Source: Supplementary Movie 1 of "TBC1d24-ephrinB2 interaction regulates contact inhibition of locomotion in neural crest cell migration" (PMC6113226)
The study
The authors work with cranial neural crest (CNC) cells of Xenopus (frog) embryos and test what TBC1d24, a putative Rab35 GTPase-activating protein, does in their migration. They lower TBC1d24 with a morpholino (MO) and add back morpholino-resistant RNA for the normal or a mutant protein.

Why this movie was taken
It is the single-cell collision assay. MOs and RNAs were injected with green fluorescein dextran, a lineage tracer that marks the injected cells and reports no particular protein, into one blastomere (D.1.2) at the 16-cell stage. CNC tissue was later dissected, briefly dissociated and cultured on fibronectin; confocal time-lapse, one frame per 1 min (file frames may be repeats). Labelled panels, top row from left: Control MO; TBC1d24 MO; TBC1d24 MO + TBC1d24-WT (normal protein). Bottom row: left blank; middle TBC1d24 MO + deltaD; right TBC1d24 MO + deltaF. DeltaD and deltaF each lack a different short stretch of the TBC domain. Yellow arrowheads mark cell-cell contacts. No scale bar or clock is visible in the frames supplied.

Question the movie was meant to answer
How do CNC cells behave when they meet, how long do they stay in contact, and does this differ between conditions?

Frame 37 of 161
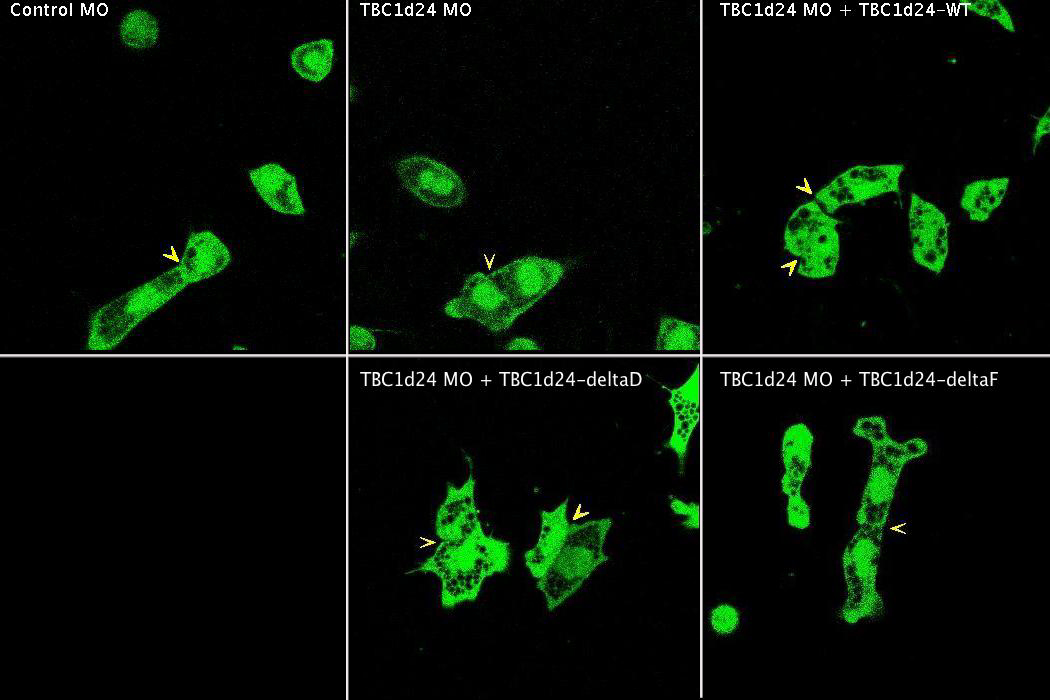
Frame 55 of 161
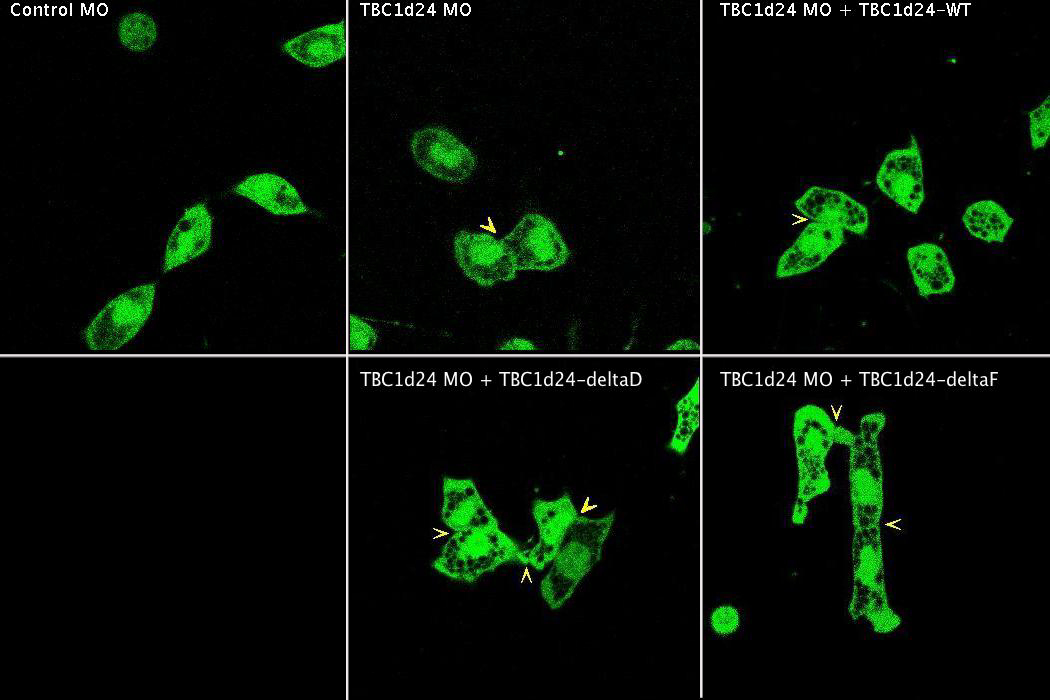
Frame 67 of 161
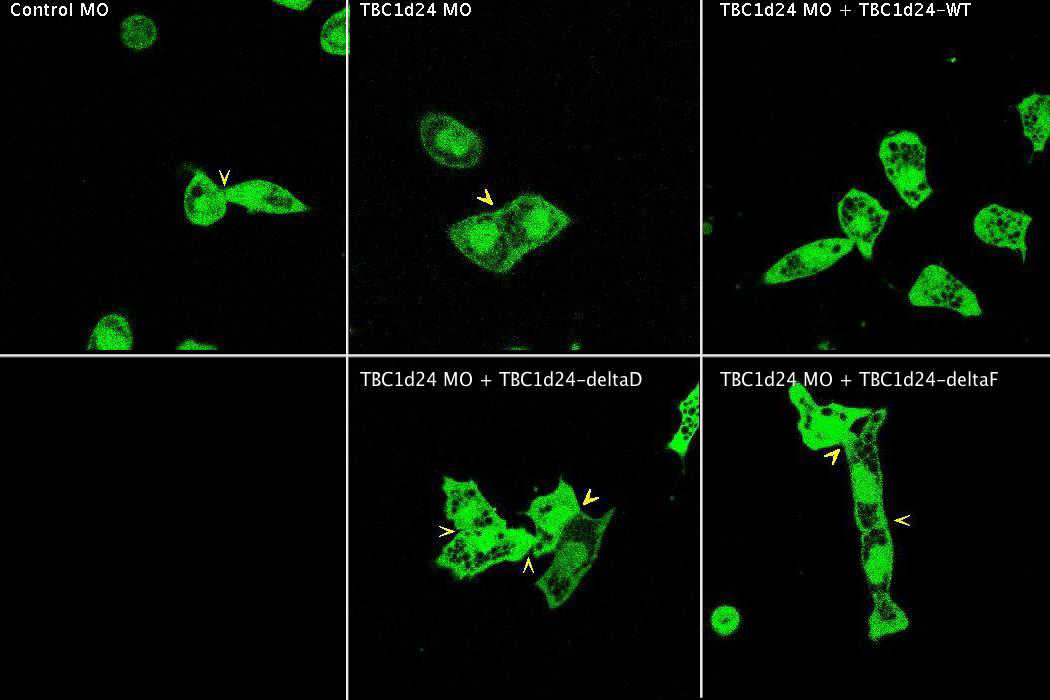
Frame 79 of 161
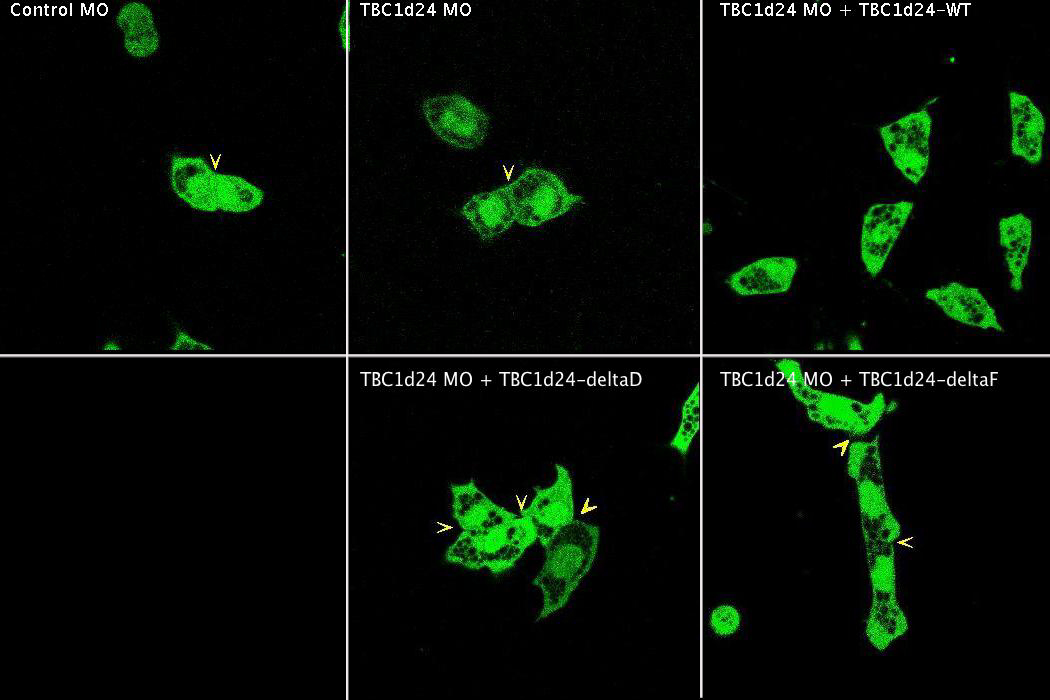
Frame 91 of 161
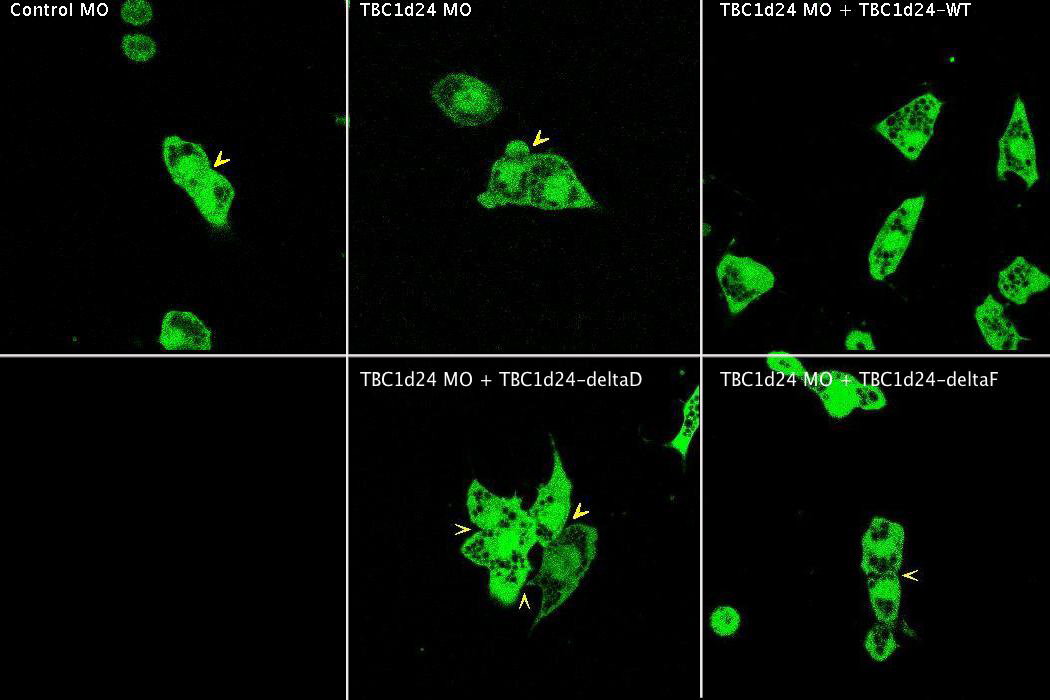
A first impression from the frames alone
Control and WT-rescue cells often swap one partner for another, while MO and mutant-rescue cells add partners and keep the old ones. Seen: the WT-rescue third cell reaches or nearly touches a further cell at its free end by 45, and its link to the original pair has opened by 50. The middle control cell leaves its lower partner around 54 and is joined to its other neighbour by 67. The middle WT-rescue cell gains a lower partner at 152 and has lost its upper partner by 157. In contrast, the MO pair gains a third cell by 133, the deltaF chain holds a neighbour from about 49, and the deltaD pairs merge, each while keeping earlier contacts. Inference: a new contact may help trigger release of the old one, through pull or competition for a limited pool of surface cadherin, and TBC1d24 may set how many contacts a cell can hold. Pairwise contact duration alone would miss this. The events are few and cell density differs between panels.

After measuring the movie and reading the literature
Crest cells bump serially; partner-swap trigger not shown
In one film of frog neural crest cells, none of the three nominated partner swaps is a clean, completed swap (one is possible), so the idea that touching a new neighbour triggers release of the old one is not shown; knock-down cells do stay in contact longer, as the authors already reported.

The decisive tests could not be run: there is one field per condition, eight control and WT releases, and no cadherin label. What follows is what this movie shows.

Neural crest cells normally collide, retract, turn and leave. The first reader proposed that control and WT-rescue cells swap partners while TBC1d24-depleted and mutant-rescue cells collect them, and that a new contact may trigger loss of the old one.

The movie holds 27 distinct images, each repeated six times. I scored contacts by the dimmest point on the brightest path between two cells and by gap width. Clear cases score correctly; a middle range is ambiguous.

None of the three nominated swaps is a clean, completed swap. The WT third cell touches a new neighbour at 43-48, then loses both contacts at 49. The control middle cell breaks from its lower partner while the body of the next cell is 33 pixels away, although a faint protrusion reaches towards it in the same image. The WT middle cell gains a lower partner at 151 and its upper contact then thins to a slit of about 3 pixels when the movie ends: possible, unfinished. Five of eight control and WT releases had no second contact scored beforehand. Releases were nevertheless more frequent with a second contact, 3 of 9 contact-images against 5 of 34 (odds ratio 2.9, p=0.33). That leans towards the first reader but establishes nothing.

In the mutant panels, three of four cells that gained a second partner kept the older one. The exception is a deltaD cell that joined the left pair, then lost its original partner at 117-129 and partly regained it. The deltaF pair also parted by 129. So the contrast is a tendency in a few cells, not a rule.

The simplest account, inferred, is serial contact inhibition: a cell turning away from one neighbour meets the next in that direction. Where contacts last twice as long, collisions overlap and cells accumulate. The paper plots that contact-time difference, with raised E-cadherin and unchanged free speed, but I found no score of partners per cell. Earlier work links E-cadherin to suppressed repulsion and tension to separation. The nearest result is a published model in which a cell striking a stuck pair may detach one member and stronger adhesion gives larger clusters.

The other movies opened cannot test the idea. The supported part is the known difference in contact duration; the trigger and its mechanism are untested.

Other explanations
1. A new contact triggers or hastens release, by pull or protrusion (about 12%). For: odds ratio 2.9 (3/9 vs 5/34); WT 43-49 and 151-161; possible thin touch in control 55-59. Against: p=0.33-0.62; 5 of 8 releases without a second contact; the WT original pair survived a third cell.

2. Limited cadherin pool, TBC1d24 setting contact capacity (about 3%). For: membrane E-cadherin is raised in MO and mutants (Fig 5d); 3 of 4 mutant-panel cells kept the older contact. Against: cadherin is not seen in this movie; the deltaD upper-right cell lost its old partner after gaining a new one.

3. Field choice and density (a contributor, not excluded; about 5% as main cause). Area fraction 0.072 control, 0.061 MO, 0.094 WT, 0.097 deltaD, 0.069 deltaF; it does not sort by phenotype, but there is one field each and the MO, deltaD and deltaF panels start with pairs already together (as do one control and one WT pair).

4. Image limits. Repeated images hide order within a step; saturated dextran hides thin gaps and cannot separate adhesion from apposition. This affects WT 43-48, WT 157 and control 55-59, not the large separations.

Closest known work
Nearest: PMC5161303 (opened). Model of crest cell collisions: with sticking parameters, a single cell hitting a stuck pair may make one cell of the pair detach, and larger adhesion gives larger clusters. Same contrast as the proposal. Differs: simulation on 1D stripes, no TBC1d24, no dish data. What would be left as new is only a measured link in real cells between a new contact, release and TBC1d24, and this movie does not supply it.

PMC4552721 (opened): Xenopus crest; E-cadherin represses CIL, repolarised protrusions pull the junction apart. No partner-exchange scoring in the passages read.

PMC5988567 (opened): tension across the contact is needed for separation. No third-cell test in the passages read.

PMC4509518 (opened): commentary; cites Abercrombie on speed falling with number of contacts; the separation triggers it lists do not include a new neighbour.

PMC6113226 (source, opened): contact duration only.

Searches, judged from titles and openings, returned no experimental paper on a new contact triggering release in crest cells; this is not proof of absence.

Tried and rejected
Swap as a general rule in control/WT: not supported (0 of 3 clean; 5 of 8 releases with no second contact). 'Mutants never drop old partners': contradicted by the deltaD upper-right cell at 117-129 and the deltaF pair parting by 129. Density as sole cause: area fractions do not sort by phenotype, but one field each cannot settle it. Automatic object counts were spoiled by merged and edge cells and not used. Shuffled times were not run (eight releases); Fisher was used although contact-images are not independent. My first draft said control release came before the new contact; narrowed, because a faint protrusion is visible in a check. It also gave too clean a range for the bottleneck measure; corrected, since 28-60 is ambiguous.

